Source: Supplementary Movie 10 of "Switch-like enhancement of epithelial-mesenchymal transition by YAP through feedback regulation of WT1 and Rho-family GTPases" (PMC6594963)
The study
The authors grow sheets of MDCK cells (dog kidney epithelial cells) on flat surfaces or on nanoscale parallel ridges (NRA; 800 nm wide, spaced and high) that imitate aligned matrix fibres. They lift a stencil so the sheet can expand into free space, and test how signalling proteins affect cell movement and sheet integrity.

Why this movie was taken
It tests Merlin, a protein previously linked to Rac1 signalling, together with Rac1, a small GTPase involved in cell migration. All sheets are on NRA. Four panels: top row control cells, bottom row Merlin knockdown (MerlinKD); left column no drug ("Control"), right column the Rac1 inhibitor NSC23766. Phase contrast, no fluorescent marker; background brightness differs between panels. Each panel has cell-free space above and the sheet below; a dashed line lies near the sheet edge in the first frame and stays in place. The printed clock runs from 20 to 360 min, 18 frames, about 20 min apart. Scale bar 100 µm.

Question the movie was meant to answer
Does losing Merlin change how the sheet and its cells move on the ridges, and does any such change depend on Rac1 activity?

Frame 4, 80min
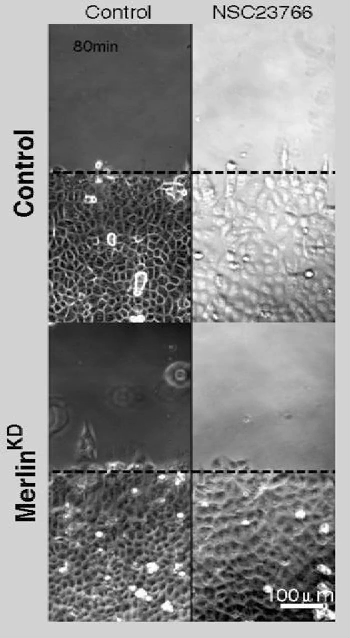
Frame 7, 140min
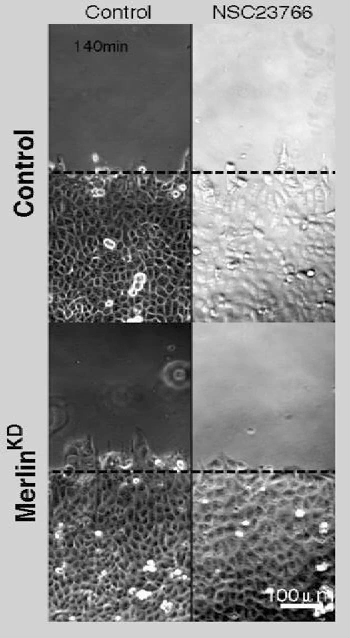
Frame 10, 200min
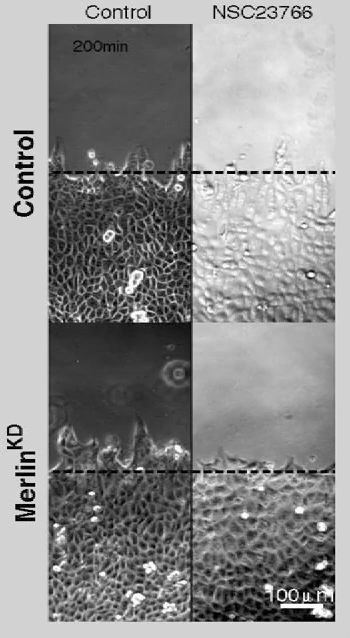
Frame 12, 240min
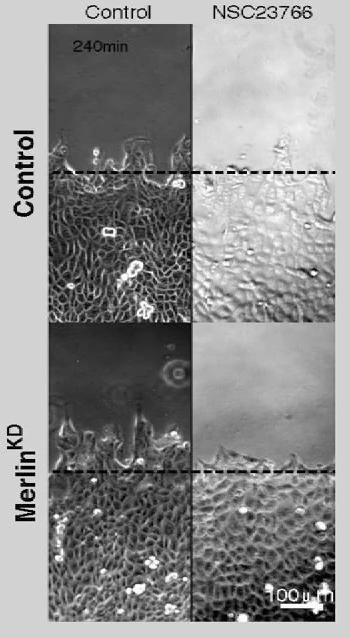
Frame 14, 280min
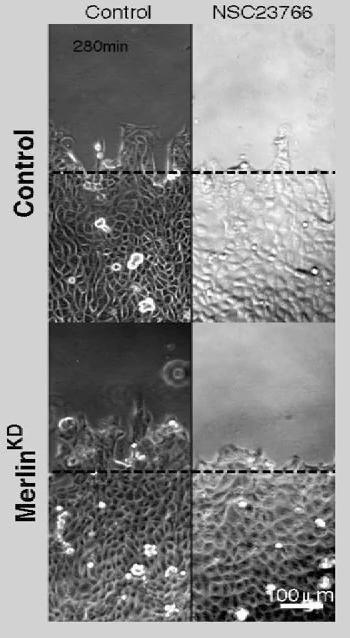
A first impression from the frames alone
Under Rac1 inhibition, followers move forward although most of the margin barely does. Seen: the initially loose front with elongated cells becomes tighter with smooth concave edges. Followers move about 50-60 µm in total, but the margin gains only about 20 µm on average, and one stretch ends about 25 µm behind the line. Inference: migration of followers and protrusion at the margin may be separable, with followers filling a sparse front, or contractility dominating once protrusion is weak. The lower starting density is a strong alternative.

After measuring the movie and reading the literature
Rac1-blocked sheet moves up behind stalled edge stretches
In this sheet with Rac1 blocked, cells behind the front moved forward about 45 to 50 µm in four and a half hours, while about half of the edge stood still or slipped back and one finger of cells ran ahead.

What cannot be tested comes first. No density-matched sheet, myosin signal or ROCK co-treatment exists for this condition, so cause and mechanism stay open. The one available cross-check, ITX3, which blocks a Rac1 activator, came out against a general Rac1 rule.

What is seen: in the NSC23766 control sheet, cells behind the front move up. Band medians are 50-64 µm over the movie, with synthetic shifts recovered, and kymographs show it without segmentation. Between frames 5 and 18 followers gain 43-52 µm, while the edge gains 34 µm on average but 14 µm at the median. The edge falls short of the cells 60 µm behind it in 10 of 15 columns. The rest matters too: one finger outruns its followers and the left flank fills an initial gap. The smooth concave edges come from two late local retractions, not from general tightening.

Counted the same way in other sheets, the edge falls short in 8/10 columns of movie 8's and 5/8 of movie 9's NSC23766 control, together 23/33, against 1/32 in untreated control sheets. Modified cells with drug are mixed: 9/10 YAPKD, 6/15 MerlinKD, 3/8 YAPOE. Several results limit this. In mean gain the edge is behind in only 3 of 6 drug panels. Over the whole movie the counts fall to 5/10 and 4/8 in movies 8 and 9. ITX3 gives 1/28. Followers are not spared: 120 to 33 µm in movie 8, 111 to 22 in movie 9. Fast untreated sheets track less well, which exaggerates the contrast. Differences of a few pixels approach edge-tracing error.

The paper already plots the main effect. Fig. 6e and Supplementary Fig. 14 show speed falling from edge to interior without drug and an almost flat profile with NSC23766. Supplementary Fig. 15 has myosin data only without NSC23766. Edge position against follower displacement was not plotted in what I viewed. In MDCK, dominant-negative Rac1 slows leaders and followers, and bulk velocity depends on density and lamellipodia.

My reading (inference, about 55%): NSC23766 slows the whole front zone and removes the edge's usual lead; in a patchy front the remaining flow fills gaps while unsupported arms retract. Density (about 35% as contributor), margin contractility (about 20%) and drug specificity (about 25%) remain live. It is a local, heterogeneous form of a published flattening, so interest is low.

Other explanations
1. Initial density or field choice as a material contributor: about 35% (can coexist). For: this front is visibly loose; bulk velocity depends on density in PMC5990758. Against: movie 8's control sheet, denser by eye (not counted), shows 8/10 columns in frames 5-18. Untested with matched density.
2. Margin contractility or purse-string as main cause: about 20%. For: late dark smooth arcs, concave edges in movie 8 NSC control. Against: smooth arcs also in untreated YAPKD and in Y27632-treated YAPKD sheets (by eye), while untreated YAPKD margins lead in 10/10 columns. No myosin in these drug-treated fields.
3. NSC23766-specific or dose effect rather than Rac1: about 25%. For: ITX3 does not reproduce it (1/28). Against: ITX3 blocks only one activator.
4. Late recovery from drug: about 10%. Late acceleration also occurs in untreated panels.
5. Measurement artefact: the existence of follower motion, under 5% (kymographs). The size of the mean deficit, 4-5 px here and 2 px in movie 8 control, could be partly edge-tracing error; the drawn edge sits several px outside the cells.

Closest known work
Nearest: PMC6594963 (source, opened in passages): same experiment, flattened speed profile. Left as new: only signed edge position against signed follower displacement, column by column.
PMC12377714 (opened in passages): dominant-negative Rac1 in MDCK slows leaders (0-0.3 mm) and followers (0.6-1.2 mm). Same: both slowed, as here. Differs: no edge-to-follower comparison inside the first 0.3 mm, no ridges.
PMC5990758 (opened in passages): CK666 removes lamellipodia, lowers bulk velocity; velocity follows density, not distance to the front. Differs: Arp2/3, no edge comparison in the passages read.
Abstracts only: PMC3053312, PMC12527913 (crawling at convex, purse-string-like movement at concave edges), PMC13404738 (compressive stress drives gap closure).

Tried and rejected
Script failures on indexing, fixed. Drift rejected as cause. Uniform tightening rejected. 'Followers unaffected by the drug' rejected: they are slowed about 3.6-fold and 5-fold in movies 8 and 9. 'Drug cuts the margin more than followers in every movie' rejected: 2 of 3 pairs. My earlier 'movie 8 shows no deficit' rejected: it used frames 1-18 and a scale of 37 instead of 39 px per 100 µm; in frames 5-18 it is 8/10 columns, though the mean gap is only 6 µm. ITX3 tested as a second Rac1 route: negative. Autocorrelation as cell-area proxy: inconclusive. Untreated YAPOE excluded, edge leaves the panel.

